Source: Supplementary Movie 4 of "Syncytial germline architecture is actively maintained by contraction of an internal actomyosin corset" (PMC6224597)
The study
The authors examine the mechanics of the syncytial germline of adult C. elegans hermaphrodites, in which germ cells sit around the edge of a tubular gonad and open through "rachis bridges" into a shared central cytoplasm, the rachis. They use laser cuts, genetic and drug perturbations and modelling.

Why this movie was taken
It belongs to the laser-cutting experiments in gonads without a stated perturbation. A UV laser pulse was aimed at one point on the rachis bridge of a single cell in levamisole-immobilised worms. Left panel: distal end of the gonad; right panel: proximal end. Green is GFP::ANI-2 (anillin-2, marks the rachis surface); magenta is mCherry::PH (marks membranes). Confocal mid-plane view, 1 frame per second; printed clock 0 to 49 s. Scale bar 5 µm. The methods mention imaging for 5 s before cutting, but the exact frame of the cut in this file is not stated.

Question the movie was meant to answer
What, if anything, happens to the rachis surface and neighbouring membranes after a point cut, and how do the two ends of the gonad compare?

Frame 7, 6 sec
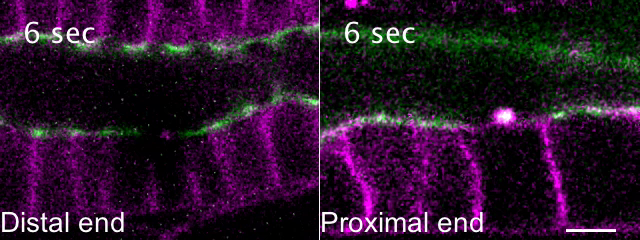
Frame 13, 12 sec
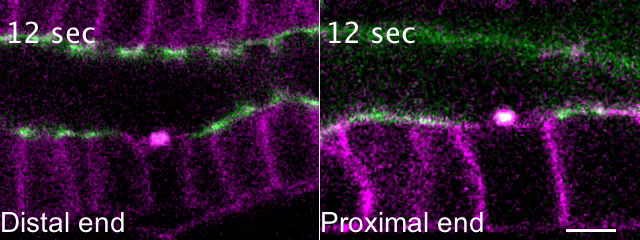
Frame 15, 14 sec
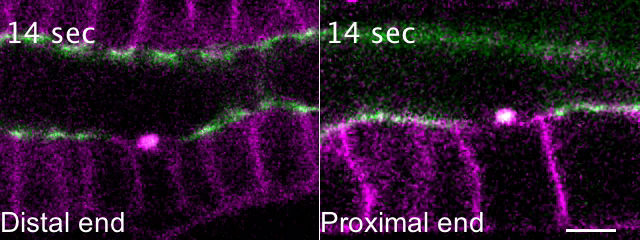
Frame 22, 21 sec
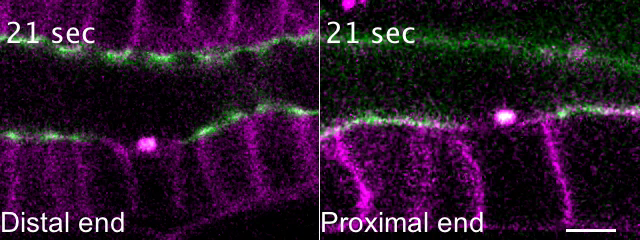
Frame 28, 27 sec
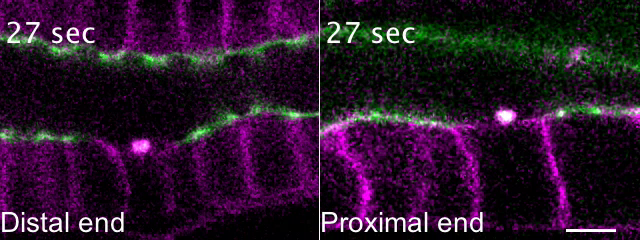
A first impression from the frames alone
PH-positive membrane spans much of the proximal opening without an ANI-2 lining. A faint PH line lies at the height of the old lining on both sides of the damaged body from about 5 s to the end, weaker on one side and lost in some frames, while ANI-2 stays absent. ANI-2 was partly bleached, so its absence does not prove that the cortex is gone. Inference: the pulse severed or stripped the cortical lining while membrane survived or resealed within seconds. That would mean tension can be released without a lasting membrane hole.

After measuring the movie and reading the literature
Membrane label returns where laser hit worm germline
In one laser-hit spot at each end of the worm gonad, the membrane label goes dark and comes back within seconds while the anillin label largely does not, a mismatch that bleaching of a mobile and an immobile protein could produce, so the movie does not show that the tense lining was stripped off a surviving membrane.

Not testable here: whether the membrane was breached. There is no leak test, 3D stack, actin marker or PH bleach-only control, and the sample is one proximal and one distal cut.

After the proximal cut, a membrane-labelled line does run along the old rachis surface on both sides of the damaged body while most anillin signal is missing. The pulse is at clock 3 s. The ridge is clear in averages and detected in 44/44 single frames on the right and 40/44 on the left. It is not glow: the mirror side is dark. Anillin is about 7% of its former level on the left but 25% on the right.

The mismatch between labels need not mean that cortex was stripped from membrane. Just after the pulse, PH on the line is about 20% of its former level and refills from the flanks within about 2-5 s. Cell-cell membranes below, which were not aimed at, dim and recover over similar times in both panels, while distant distal ones do not dim consistently. Anillin here is mostly immobile (29% mobile, half-time 129 s), predicting about 6% return by the end. Bleached anillin with no cut stays dark in Movie 2. Anillin signal is lost, not piled up at the flanks, so the gap is not retraction alone; loss by bleaching and by destruction look alike in that test.

Several measurements resist a pure bleaching account. The line recovers less than the lateral membranes. Anillin texture parts by 1-1.7 µm, more than the membranes (0.1-0.6 µm), so some lining did retract. In the distal panel, the PH-only membrane bows and ends brighter than before the cut. In Movie 6, uncut lining loses anillin without recovery, as bleaching predicts, but PH there shows no clear fast return and its controls are unstable. En-face wounds look mostly dark and do not settle it.

My reading, at about 65%, is bleaching wider than the lesion, with PH returning on surviving or resealed membrane. The paper prints this recording (Supp Fig 1f) and plots displacement; the passages read do not discuss the line. PH loss and return around a laser wound is known in worm epidermis, and cortical opening without severe wounding in worm embryos. The practical point is modest: in these two cuts the width of the ANI-2 gap should not be taken as the width of the wound.

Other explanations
1. Cortex severed or stripped over most of the dark zone with membrane surviving (the reader's inference): about 15%. For: ANI-2 retraction of 1-1.7 µm; distal PH-only membrane bows; loss of ANI-2 signal could be destruction. Against: bleaching alone predicts the darkness. Probably true in a smaller central zone.
2. Membrane holed, then resealed within about 2-5 s: about 10% as the main cause of the PH dip. For: line nearly dark at frames 4-5 and fills inward; distal PH brightens later. Against: lateral membranes not aimed at behave alike. Not excluded.
3. Out-of-plane rachis membrane in the optical section: about 7%. Against: it must have been bleached too. Not excluded without 3D; en-face wounds look mostly dark, which is compatible.
4. Body halo, display rescaling, whole-field bleaching or splice: about 3% together. Mirror side dark; distant lining 0.95-1.24 at frames 4-14 and 1.02 at frames 40-50.

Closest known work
Nearest: PMC7043892 (opened). Laser wounding of the C. elegans epidermal syncytium: PH-PLCdelta signal vanishes over an area larger than the wound, then reappears and reorganises by 15-30 s. Same: transient PH loss and return around a laser lesion in a worm syncytium. Differs: epidermis, slower, true wound response.
PMC5371431 (opened): worm embryonic epidermal actin cortex cut; over 80% of cuts open the cortex locally without severe wounding, with calcium imaging and a bleaching estimate of initial width. Differs: embryo, actin marker.
PMC10112912 (opened), PMC11376560 (opened): rachis or apical cuts in this germline; recoil only in passages read.
PMC8548275 (opened): infrared pumping through rachis bridges, no cut.
PMC6164371 (opened): PH-domain bleaching methods, background.
Left as new: only that the PH return and ANI-2 darkness occur in the germline rachis, in 1 proximal and 1 distal cut.

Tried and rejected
Body halo: rejected by mirror side. Noise: rejected by averages and shifted-box null. Whole-field change in the proximal panel: rejected by distant lining. Retraction alone as the cause of the ANI-2 gap: rejected by label balance with no pile-up. Movie 6 as a PH control: inconclusive, because control areas drop by half and late boxes drift (some ANI-2 boxes fall to 0.07-0.16, some right-control boxes to 0.42). En-face search in Movies 3 and 5: interiors mostly dark, some debris haze; neither repeat nor refutation, since membrane may leave the plane. ANI-2 sliding: kept weak, one flank correlation with possible late drift. Distal line profiles at x 108-114 and 194-200 in early frames caught lateral membrane and were not used.

